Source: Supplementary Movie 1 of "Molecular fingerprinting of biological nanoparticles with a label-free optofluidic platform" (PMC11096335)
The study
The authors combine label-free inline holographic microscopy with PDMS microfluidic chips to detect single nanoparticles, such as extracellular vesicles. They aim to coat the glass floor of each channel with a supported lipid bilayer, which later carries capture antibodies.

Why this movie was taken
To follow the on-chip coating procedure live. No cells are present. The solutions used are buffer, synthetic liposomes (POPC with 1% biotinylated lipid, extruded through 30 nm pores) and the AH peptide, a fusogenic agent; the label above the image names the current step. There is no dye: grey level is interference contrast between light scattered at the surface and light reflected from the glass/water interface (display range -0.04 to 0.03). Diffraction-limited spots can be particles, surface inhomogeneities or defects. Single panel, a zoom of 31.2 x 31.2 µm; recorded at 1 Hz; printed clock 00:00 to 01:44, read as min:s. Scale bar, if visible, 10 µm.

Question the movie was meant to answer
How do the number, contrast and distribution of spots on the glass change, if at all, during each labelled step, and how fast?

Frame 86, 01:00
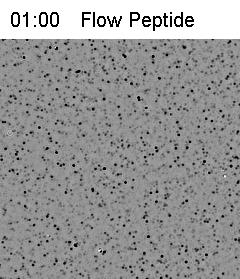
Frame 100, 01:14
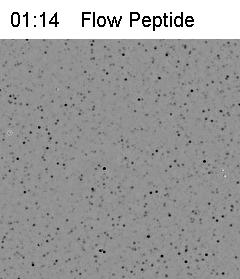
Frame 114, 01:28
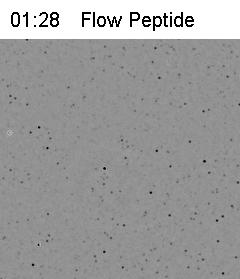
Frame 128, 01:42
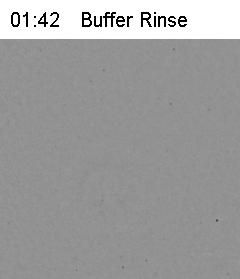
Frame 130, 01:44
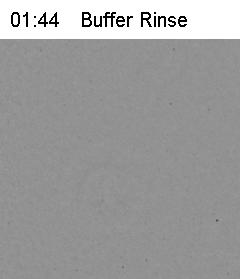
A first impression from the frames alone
The vesicles seen being lost under AH carry too little lipid to coat the field. Frames and notes: about 1,100 dark vesicles at 00:59, well under half as many spots at 01:00, with flat background between them. Inference from geometry: if a vesicle is about 60 nm across (assumed, not measured), its membrane flattens to roughly 0.011 square micrometres, so the 973 square micrometre field needs about 85,000 vesicles. A thousand would cover about 1%. So the visible disappearances cannot themselves build a continuous bilayer. Either most lipid was already on the glass as invisible bilayer or as vesicles below detection, or the clean final surface is largely uncoated. Visible spot loss would then measure clean-up of stragglers rather than coating.

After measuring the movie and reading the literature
Visible vesicle loss is probably clean-up, not coating
In one field of one movie, the dark spots that disappear during the peptide step probably hold only a few percent of the lipid needed to coat the glass, which fits the authors' own view that they are leftovers on a bilayer already formed; the abrupt drop at 01:00 is a cut to a different patch of glass, not the peptide's effect.

Vesicles that rupture on glass spread into a film this microscope does not show as spots. The first reader asked whether the vesicles seen vanishing under AH peptide could have supplied that film. Nothing in the movie measures coverage directly, so the answer rests on a lipid estimate for one field.

The sudden drop at 01:00 is not biology. Neighbouring frames before it correlate at 0.987; across it the value is 0.009. Only 13.8% of 1,225 strong spots find a partner, against 14.6% by chance, while 98% persist one frame earlier. The movie jumps to another place with another normalisation, so only loss within the peptide segment counts. That loss is real: 242 of 321 deep spots faded by half or more in 20 seconds, against 75 of 859 in the last 20 seconds of rinse. The peptide, or the solution change that comes with it, acts strongly on the vesicles it meets.

How much lipid is that? Counting cannot say, because counts stall near 2 per square micrometre, the ceiling the authors state, and simulated fields stall too. Image variance and graininess do better. The first peptide frame fits membrane for about 2-8% of the field. A check inside the movie, matching spot darkness to the authors' DLS sizes, supports the contrast range assumed, and the method does detect large coats of randomly placed vesicles. Against this, a nearly regular layer of equal 30 nm vesicles with weak contrast would escape it, and very faint vesicles raise the figure to about 15%. The reader's 1% was probably several-fold low, but the conclusion that visible losses fall short of a coat probably holds.

The likeliest source of the coat is earlier rupture. Movie 2 clears with no peptide as spot-free lanes spread, and work on silica puts bilayer onset near 20 vesicles per square micrometre, though neither tests Movie 1. One fact points the other way: Movie 1's crowded field resembles aged liposomes, which the paper says rupture less on their own. A largely bare final surface is unlikely, since finished bilayers on other samples repel particles that stick to glass.

The paper already calls the pre-peptide state the initial bilayer, the spots defects, and the peptide step repair. Its opened figures give no coverage before peptide. What remains is a rough number and a warning about the cut: a sensible, mostly anticipated caution.

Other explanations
1. AH ruptures enough undercounted vesicles to build most of the coat. FOR: counts capped near 2 per um2; an ordered layer of small vesicles could hide; aged-like field. AGAINST: random-model variance and graininess at frame 86 leave several percent, and internal calibration disfavours very faint vesicles. About 12%.
2. The final clean surface is largely bare glass. FOR: a flat bilayer gives no spots, so a blank field cannot prove coating (inference). AGAINST: Supp. Fig. 6 shows particles and EVs binding glass at tens to over 100 per 100 um2 but around 1 on finished SLB, and uniform lipid fluorescence. Those are other samples. About 8%.
3. The drop at 01:00 is instant peptide action. AGAINST: no spot positions are shared across the cut beyond chance. Below 3%.
4. Vesicles detach rather than flatten. FOR: 35% of 270 deep-spot losses exceed half the depth in one frame. AGAINST: rupture would look the same, and others fade gradually. Cannot be separated; compatible with the best explanation, and it would lower AH's lipid contribution further.

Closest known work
Nearest: PMC11096335 (source, opened): same movie, same qualitative reading (spots are defects on an initial bilayer). What is left as new: a rough lipid budget for one field and the splice at 00:59/01:00.
PMC11869362 (opened by keyword): POPC bilayer on silica by fluorescence; onset near 20 vesicles per um2, and lipid available compared with area to cover (about 30% vesicle coverage gives a 20% surplus). Same kind of accounting; nanowires and labelled vesicles, no AH.
PMC5521307 (opened by keyword): aged extruded POPC vesicles leave unruptured vesicles among bilayer patches. Same intermediate state; QCM-D/AFM, no AH in the passages read.
PMC2680641: abstract opening only. Mapar 2018 seen only as a citation. PMC1302412 not available. No AH-specific open paper found.

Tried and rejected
Aligning frames 85 and 86 by shift, flip or rotation: noise. Counting landings by frame differencing: 9,136 over frames 32-42, but flat at about 1,250 per second, so crowding-limited. My first comparison of raw disappearance events (3,344 in rinse, 1,920 in peptide) was misleading because it ignores how many spots were at risk; the per-spot test replaces it. Random-vesicle fits to dense frames are only fair, since real counts exceed the simulated ceiling, so areas are order-of-magnitude. The budget test fails for a highly ordered layer of equal small vesicles at low contrast. Background grey level as a lipid gauge: rejected, it follows normalisation.

